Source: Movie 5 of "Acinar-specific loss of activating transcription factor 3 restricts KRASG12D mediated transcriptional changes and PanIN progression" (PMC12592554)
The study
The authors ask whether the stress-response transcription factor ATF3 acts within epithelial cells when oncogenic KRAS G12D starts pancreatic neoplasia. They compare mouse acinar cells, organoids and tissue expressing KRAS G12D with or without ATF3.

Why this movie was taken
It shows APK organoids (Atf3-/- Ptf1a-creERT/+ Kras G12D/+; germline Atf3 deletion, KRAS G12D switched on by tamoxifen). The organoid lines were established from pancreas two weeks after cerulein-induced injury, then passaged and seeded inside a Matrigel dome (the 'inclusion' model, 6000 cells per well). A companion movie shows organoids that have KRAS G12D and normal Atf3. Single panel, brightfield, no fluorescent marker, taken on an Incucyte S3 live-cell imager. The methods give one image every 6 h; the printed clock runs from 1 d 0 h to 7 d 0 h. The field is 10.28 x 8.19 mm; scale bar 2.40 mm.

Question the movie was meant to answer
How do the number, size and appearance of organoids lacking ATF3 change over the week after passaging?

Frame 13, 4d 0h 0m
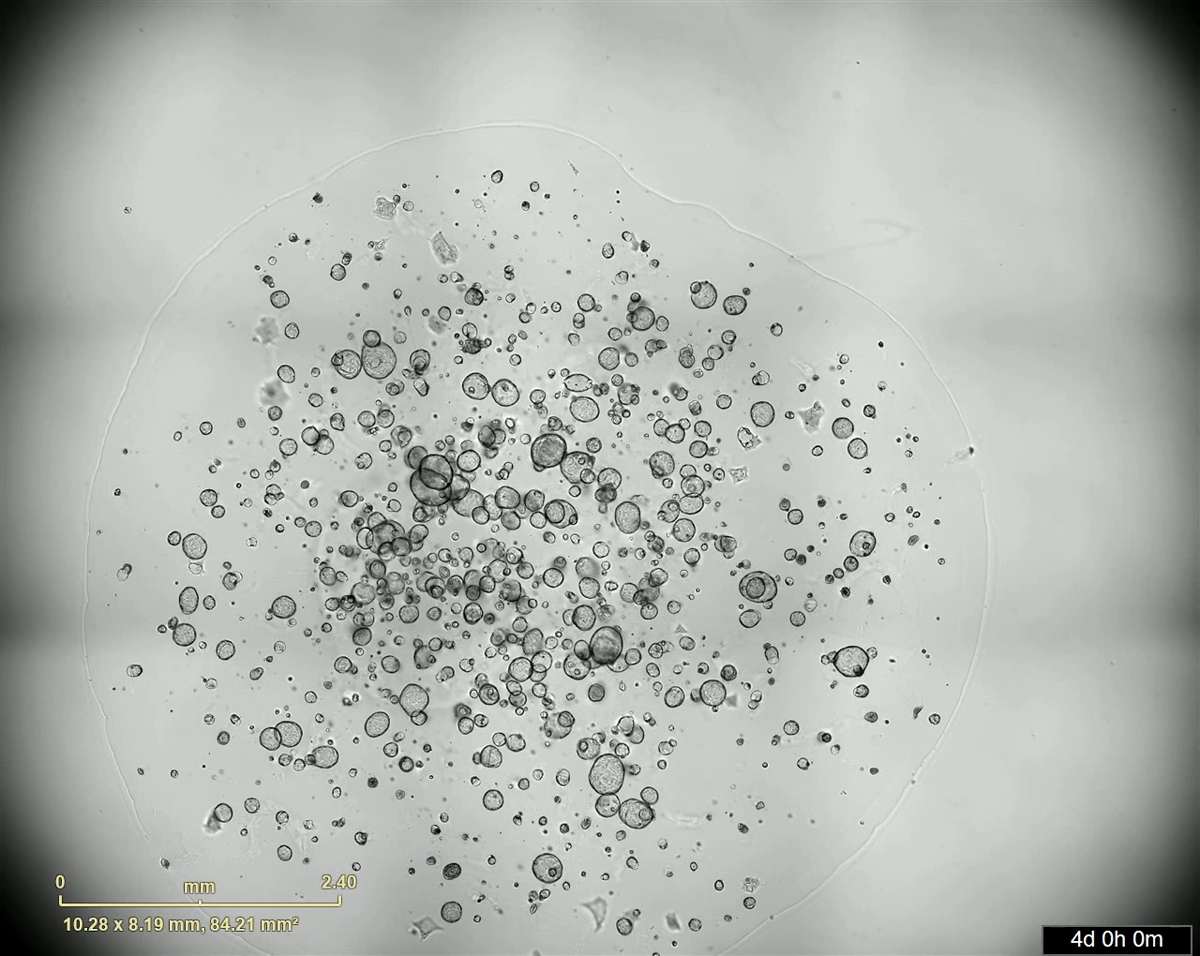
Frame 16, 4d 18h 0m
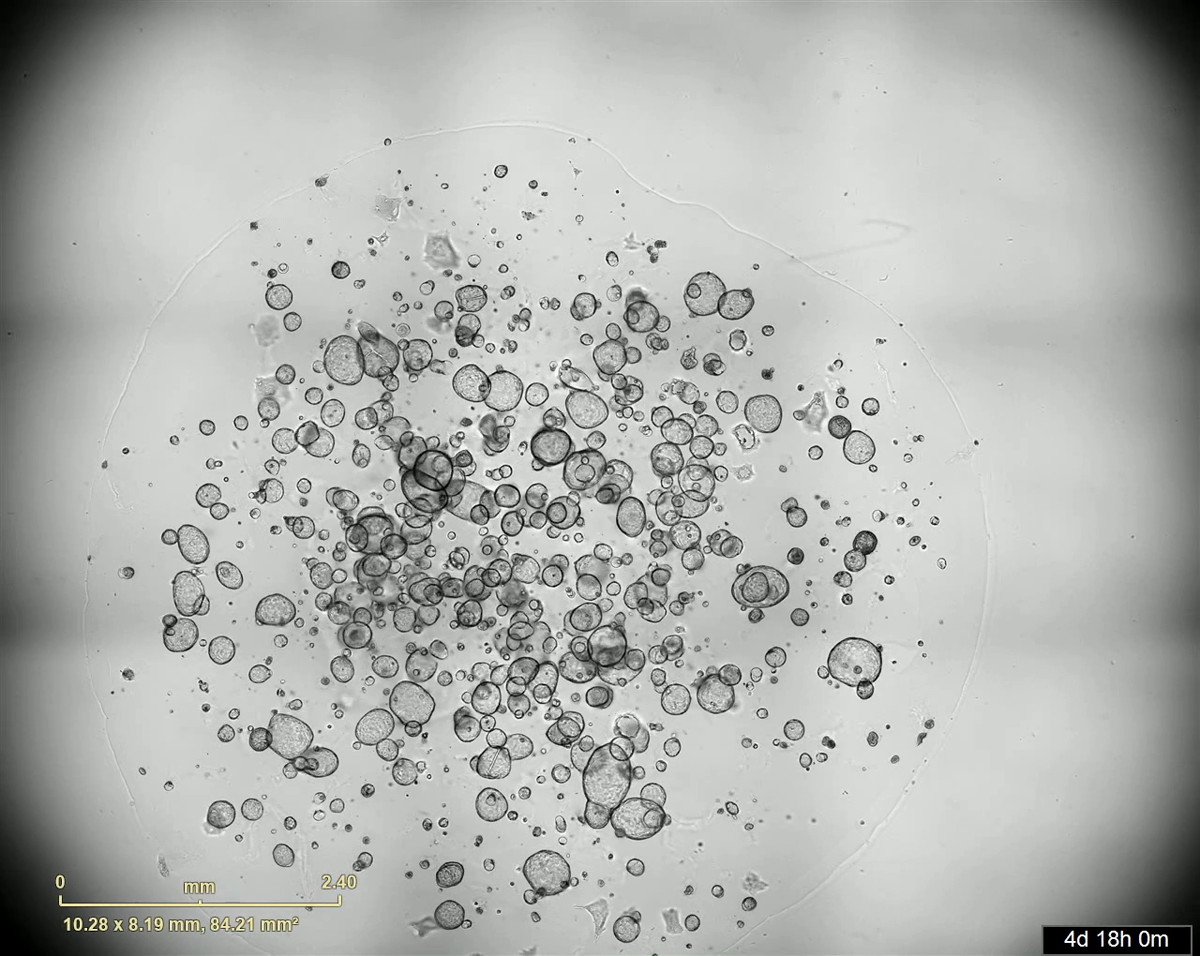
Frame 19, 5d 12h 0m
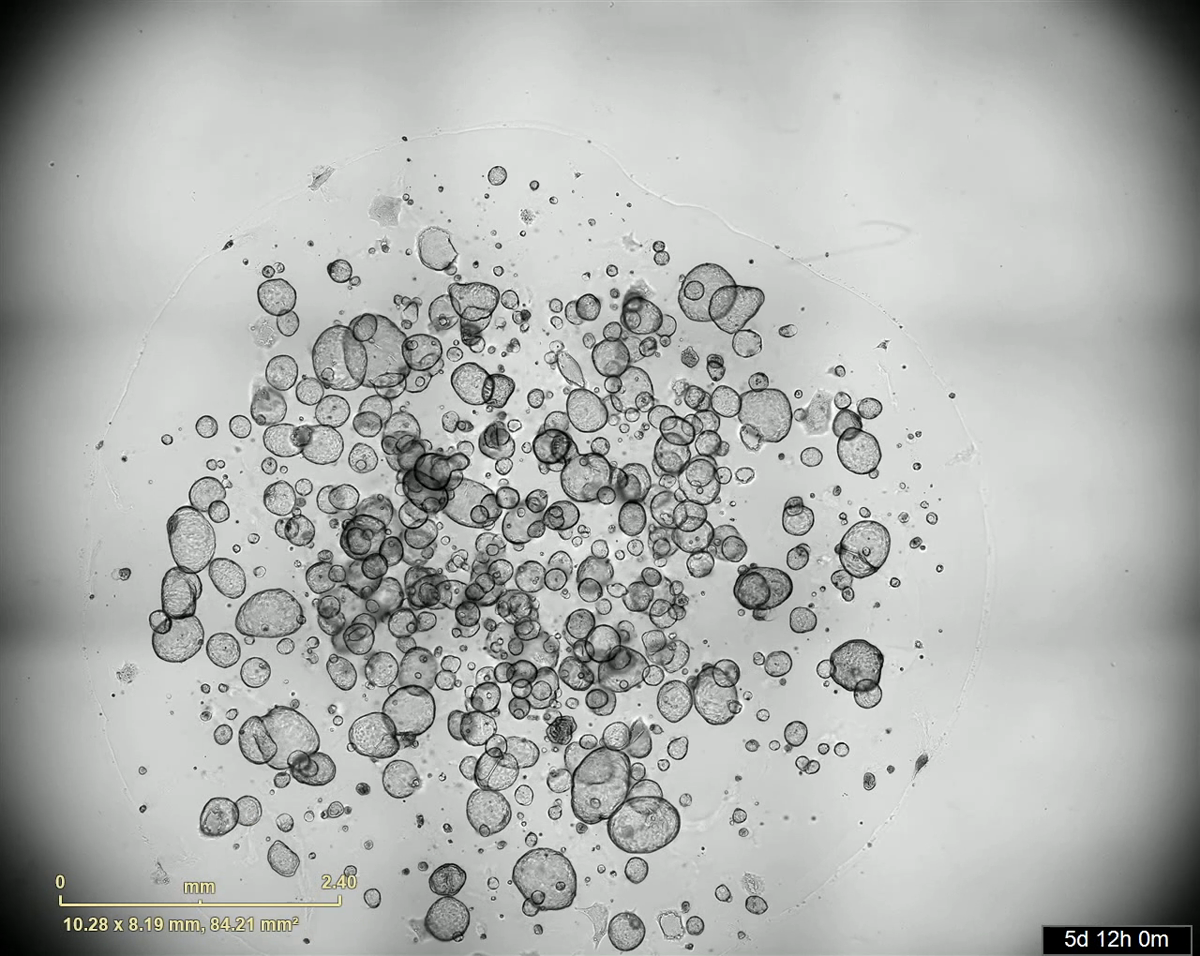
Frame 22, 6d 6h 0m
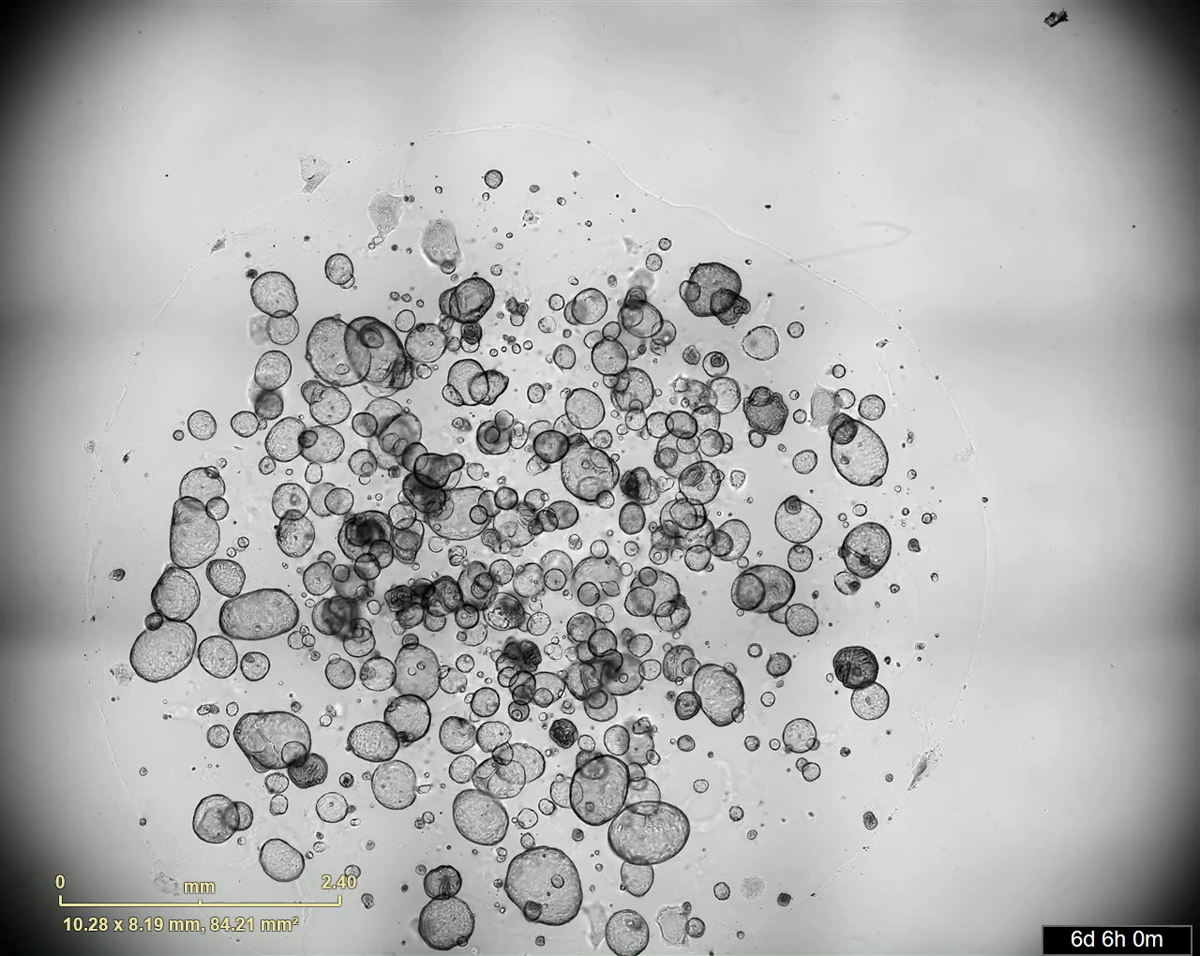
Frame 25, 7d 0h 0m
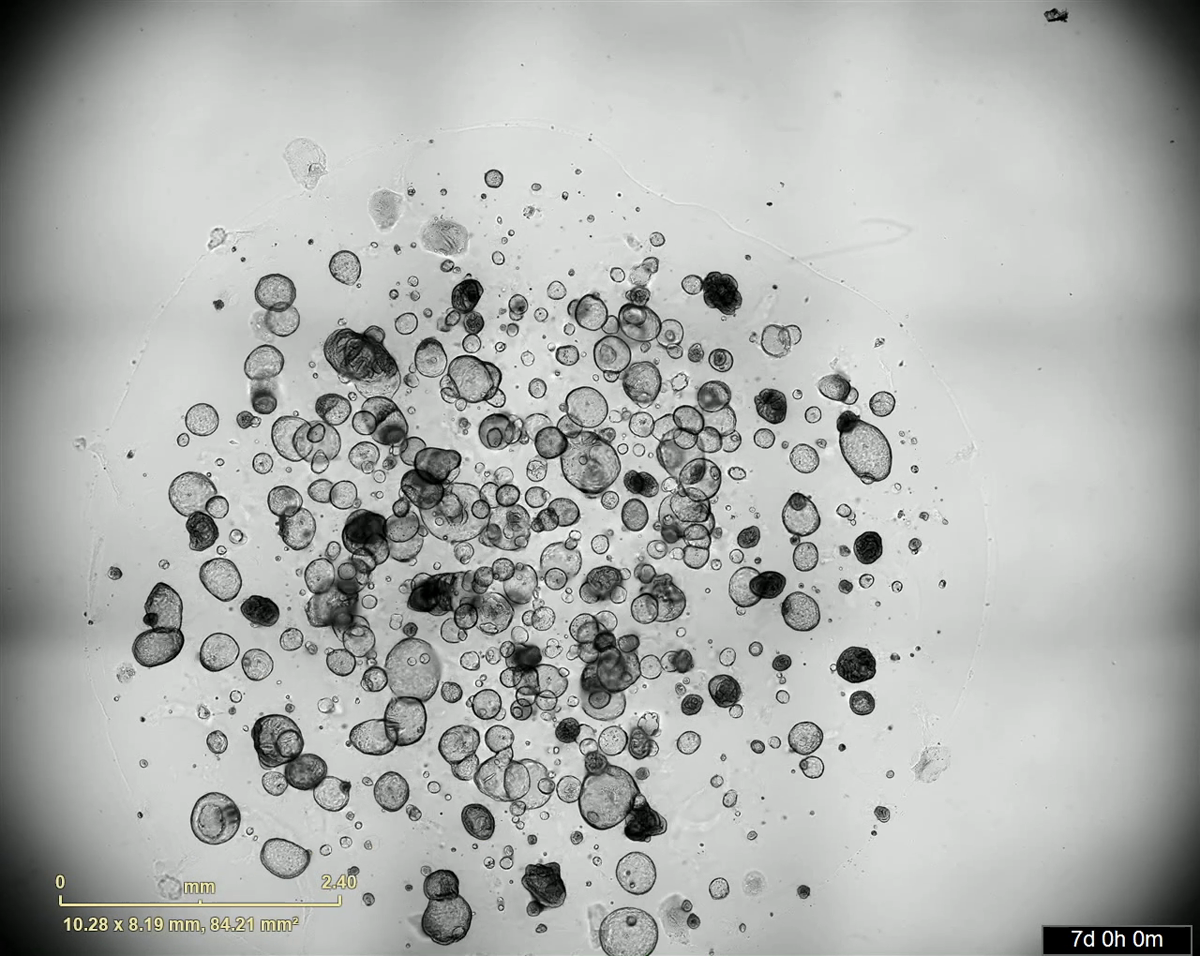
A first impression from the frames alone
Late collapse falls mainly on the largest cysts, while most small and medium cysts stay inflated. Frames show many large pale cysts turning into dark, folded bodies within single 6 h steps, with many new dark bodies between 6d 6h and 6d 12h. Smaller cysts beside them stay round and pale. My earlier notes put the failure at about half of cysts above 400 um against fewer than one in ten smaller ones. Isolated flank cysts fail as well as crowded ones, so crowding alone does not explain it. At equal pressure, wall tension rises with radius (established), so a tension threshold is a plausible inference. A second possibility is that the largest cysts are the oldest or most metabolically demanding, and fail when the medium is exhausted. Other pancreas organoids are reported to oscillate more below 400 um, so this size bias runs the other way. The movie cannot assign it to ATF3 loss.

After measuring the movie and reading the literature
Bigger pancreatic cysts collapsed more often, both movies
In two movies of hollow mouse pancreatic organoids, larger cysts were likelier to crumple into dark bodies over the last 30 hours, both without ATF3 (11 of 16 large cysts) and, less often, with it (2 of 6 large cysts).

What cannot be settled comes first. There is one well per genotype, and nothing measures pressure, wall, medium or the order of death, so cause is untested. A still of another ATF3-null culture also shows several very large cysts inflated at day 7 beside dark bodies (Fig. 3B), which speaks against a fixed failure size.

The observation itself holds. Cysts from both inclusion movies were detected at 5d 18h, shuffled together, rescaled to one size and scored at 7d. In the ATF3-null movie 11 of 16 cysts of 400 um or more collapsed, partials included, against 23 of 107 smaller ones (p=0.0003). Position and density do not account for it. The first reader's 'fewer than one in ten' is wrong: about one in five smaller scorable cysts collapsed. If all 22 untrackable cysts, all below 400 um, had collapsed, the slope halves but remains (1.14 +/- 0.38); within cysts below 400 um it is then no longer clear.

The ATF3-normal movie shows the same direction at a lower rate: 12 of 185 scorable cysts, 2 of 6 of the largest. So the size bias is not confined to the ATF3-null movie. The pooled slope is 2.36 +/- 0.44 per doubling of diameter; the interaction is near zero but with an error of 0.95, so equal slopes are not shown. At matched size the ATF3-null well had about 3.6-fold higher odds, in line with the paper's four-line comparison, though here genotype equals well.

Mechanism is open. In the ATF3-null movie, cysts that collapsed had grown faster in the previous 12 h, and size mattered after allowing for that growth; in the ATF3-normal movie growth had no effect. Abrupt folding and a few re-inflations fit a stretched wall; but the largest control cysts mostly survive. ATF3-null survivors slowed late while control survivors did not, as a depleted well would. I cannot choose between these.

The paper reports collapse, its timing, its genotype difference and propidium iodide staining (Fig. 4), but no panel or passage I saw plots it against size. The nearest paper I opened reports pancreas organoid collapse more often below 400 um, the reverse bias for mostly reversible cycles. The intestinal inflation-collapse paper could not be opened.

What remains is a modest, measured extension in two wells. Replicate wells with matched density, scheduled feeding, a lumen tracer and a death reporter would decide it.

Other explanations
1. Wall-tension or rupture threshold (about 25%, untested). For: abrupt folding, some re-inflation, faster prior growth in APK collapsers. Against: no sharp cut-off; 4/6 of the largest Movie 4 cysts survive, including one of 479 um still expanding; very large APK cysts are inflated in Fig. 3B; cysts of 190-260 um collapse too; growth has no effect in Movie 4.
2. Medium exhaustion hitting larger cysts (about 35%, untested). For: APK survivors slow at frames 20-22 (1.04, 0.97) while Movie 4 survivors grow (1.12, 1.11), p=7e-5; dark area rises late. No feeding schedule found in passages read. Against: before frame 20 the APK collapsers were the faster growers. At frames 20-22 collapsers' fitted size falls in several groups (0.86, 1.01), as expected when collapse has begun.
3. Death programme first, size as proxy for age or cell number (about 30%, untested). PI shows dying cells in collapsed bodies (Fig. 4G) but not order.
4. Scoring bias (about 10% as full explanation): flattens the slope by half at worst, does not abolish it in the full APK set.
5. Crowding: coefficient -0.35 +/- 0.32; no clear effect.

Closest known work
Nearest opened: PMC7903752: mouse pancreas organoids inflate and suddenly collapse, more often below 400 um, modelled as rupture. Same organ and collapse; differs in opposite size bias and in mostly reversible oscillation. Left as new: size-biased, mostly lasting collapse in KRAS G12D cysts, in two wells. PMC8956720 (opened): colon cancer organoids >=308 um grow more slowly; no collapse in passages read. PMC13193477 (opened): larger colon organoids and denser seeding reduce metabolic activity or growth. PMC12807866 (opened): opening tight junctions collapses pancreatic spherical lumens; not size-dependent fate. PMC8419000 (intestinal inflation-collapse): could not be opened, so prior size dependence there is unchecked. PMC12592554 (source, opened): collapse by genotype, not size.

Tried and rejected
Raw circle detection (over 1,000 false circles), replaced by rim coverage. Growth tracking gave no output once, rerun. Crowding and position: no clear effect. Sharp 400 um cut-off: not seen. General rule 'fast expansion precedes collapse': dropped, seen in APK only and absent in Movie 4. 'Same slope in both genotypes': weakened to 'no difference detected'. Cysts <154 um: not scored. 13 of 193 early-window cysts not displayed.

